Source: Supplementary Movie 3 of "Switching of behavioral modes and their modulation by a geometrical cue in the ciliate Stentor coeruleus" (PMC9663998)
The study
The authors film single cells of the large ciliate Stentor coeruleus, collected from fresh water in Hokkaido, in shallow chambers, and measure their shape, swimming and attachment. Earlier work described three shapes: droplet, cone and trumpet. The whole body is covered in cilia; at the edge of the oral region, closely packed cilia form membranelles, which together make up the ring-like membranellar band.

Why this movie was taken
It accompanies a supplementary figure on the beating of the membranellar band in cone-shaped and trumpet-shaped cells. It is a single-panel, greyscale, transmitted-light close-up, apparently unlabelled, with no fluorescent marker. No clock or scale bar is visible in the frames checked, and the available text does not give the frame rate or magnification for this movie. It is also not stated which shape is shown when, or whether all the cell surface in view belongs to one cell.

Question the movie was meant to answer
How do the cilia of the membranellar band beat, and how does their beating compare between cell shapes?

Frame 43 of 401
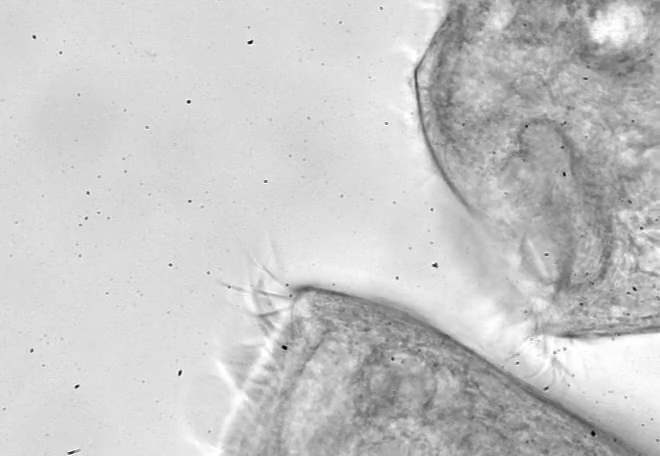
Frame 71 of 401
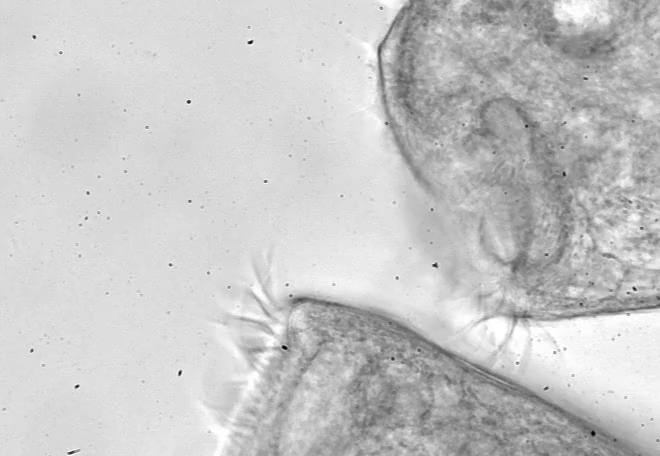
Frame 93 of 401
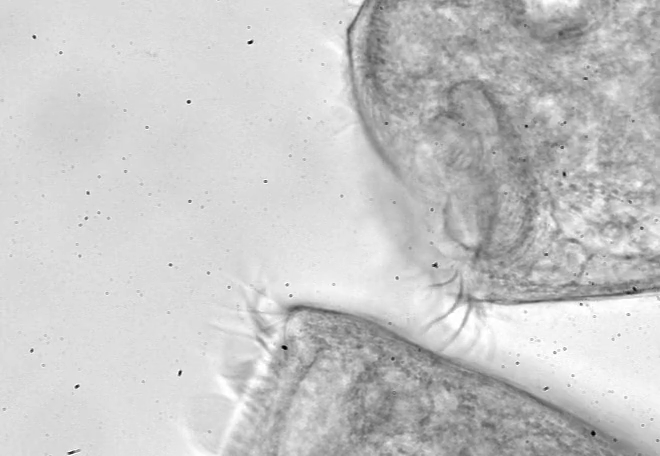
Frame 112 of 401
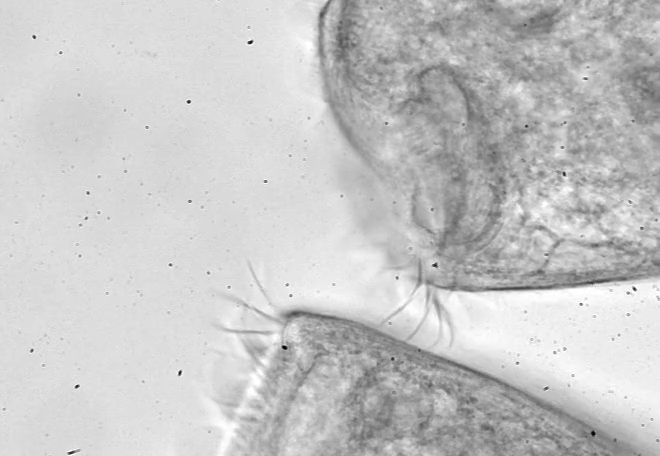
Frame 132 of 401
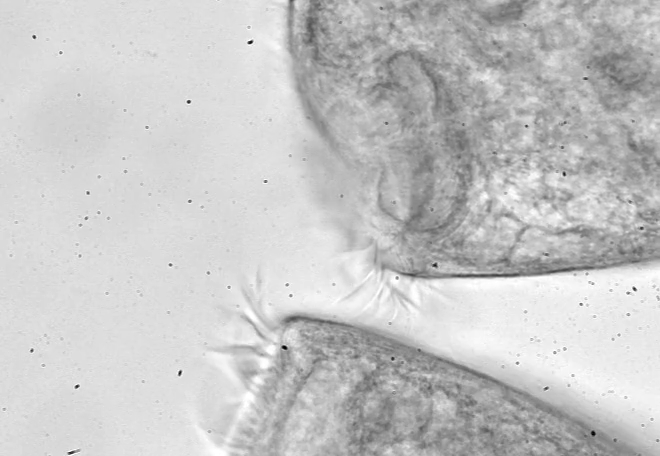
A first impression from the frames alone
A travelling, reversible dent in a neighbour's cortex beneath a beating tuft. Seen: the flank is convex, hollows locally just ahead of and under the passing tips (deepest near frame 86), the hollow shifts toward the oral corner with the tuft, then fades. No contraction follows. Inference: membranelle-driven flow or tip contact presses on a soft cortex, so the dent could act as a natural force probe of cortical compliance. The fixed specks give no flow field, so the cause is open.

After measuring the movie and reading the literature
A passing Stentor briefly dents its neighbour's side
In the one close pass filmed, the side of one giant single-celled Stentor hollowed by a few micrometres near the beating cilia of another swimming past, the hollow slid along as the swimmer passed, and the side rounded out again within about a tenth of a second while the whole cell was being tilted away.

This rests on one close pass between two Stentor, so cause cannot be tested. Supplementary Figure 11 labels the upper, swimming cell Cone and the lower one Trumpet, filmed at 2,000 frames per second in a chamber 0.2 mm deep. A 57-frame beat period in the trumpet's tuft agrees roughly with that rate, so the file spans about a fifth of a second.

The hollow is real. It is visible in raw frames and in two contour traces, peaking 4.5-5.8 px below the convex hull at frames 84-87, against about 1 px once the passer has gone. That is 2-3 um on my approximate scale. Dents of known depth, added to clean frames, were recovered to within 0.3 px.

It moves toward the oral end in the same order as the cone's tuft (rank correlation 0.88-0.96), but at less than half the speed, starting well ahead of the tuft centre and ending nearly beneath it.

"Reversible" is true only in the cell's own frame. In the microscope frame the flank simply sinks, 31-58 px, with no more than 0.6 px of rebound before frame 300. When the rigid motion of the deep cytoplasm is removed, the cortex in the middle of the dented stretch dips about 9-10 px and returns to its starting level by frame 201, with the dip reaching more oral positions later. This counts against a purely geometric front. Recovery is uneven: farther from the mouth the cortex ends 9-12 px above its start, the two traces disagree on timing at s=160-180, and the layer under the cortex, which thins by about 7 px, has only partly thickened again by frame 201.

Three-dimensional rolling remains possible. A blurred second outline, fine parallel lines under the tuft and a local loss of edge sharpness at frames 87-93 show that the outline is not a clean edge.

The best reading is that the passer mechanically loaded a soft neighbour, pushing the whole cell and pressing a local hollow. Whether fluid or ciliary touch did this is open. The flank shows no motion in time with passing cilia, in a test that would have seen 0.5 px, and the cone's flank showed no hollow when it passed the trumpet's tuft at a wider gap. No force is known, so the "force probe" idea is not supported.

The paper uses the movie only for beat form and frequency; its other movies show single cells at low magnification. Paramecium bending elastically against walls is the nearest known result. A neighbour-made moving hollow is a modest new case.

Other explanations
1. Three-dimensional rolling, tilt or focus change of the lower flank (17%). For: a blurred second outline over the oral shoulder and fine parallel lines under the tuft at frames 61-90; edge sharpness dips locally at frames 87-93; edge and ridge differ by several px near s=100-120. Against: texture stays trackable with along-flank drift mostly under 10 px; two contours and a contour-free thickness agree on the event.
2. Purely geometric front, in which the proximal flank recedes first and the unmoved shoulder makes a false dent (8%). For: no laboratory-frame rebound; slope 0.44. Against: after removing rigid motion the cortex dips about 9 px and returns at s=100-140.
3. Active bending or local contraction of the trumpet (8%). For: already moving at frame 1. Against: order and timing follow the passer.
4. Tracing artefact from cilia, specks or halos (2%). Against: visible by eye in raw frames; injected dents recovered. Contours beyond s~290 and the body-gap measure are unreliable and not used.
Sub-question inside the best explanation, direct touch by cilia: tips project close to the edge at frames 93-99; my clearance estimate (mostly 8-14 px) has a floor of 5 px and is a projection, so touch is not excluded.

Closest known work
Nearest opened: PMC4541324: Paramecium bends elastically against channel walls, relaxes, and its Young's modulus is measured. Same: a ciliate body deforms under swimming-scale force and recovers. Differs: self-bending against a wall over seconds. Left as new: a local, moving hollow in a neighbour during a pass, within milliseconds, 1 event.
PMC4786038 (opened): modelled soft ciliate deformed by its own thrust; cites about 10 um of Paramecium cortex drawn in at 1 kPa. Differs: theory, one cell.
PMC7017328 (opened): Stentor membranellar flows and waves at 1 kHz; no neighbour deformation in the passages read.
PMC8017755 (opened): Stentor cut by viscous stress, wounding.
PMC11018760 (opened): Stentor compressed and released in a device.
PMC10300678 (abstract only): lubrication between model squirmers.
Ten searches of titles and abstracts found no report of one Stentor transiently indenting another; absence there is weak evidence.

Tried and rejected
First contour tracer locked onto specks and halos; replaced after overlay check. Minimum body-gap measure jumped between tuft and body; discarded. Beat-locked flank motion: not found, with a positive control at 0.5 px. Reciprocal test, whether the trumpet's tuft dents the cone's flank: concavity at or below 1.3 px over frames 111-287, counting against a general effect, though the gap is wider there and depth was not matched; later values are tracing failures.

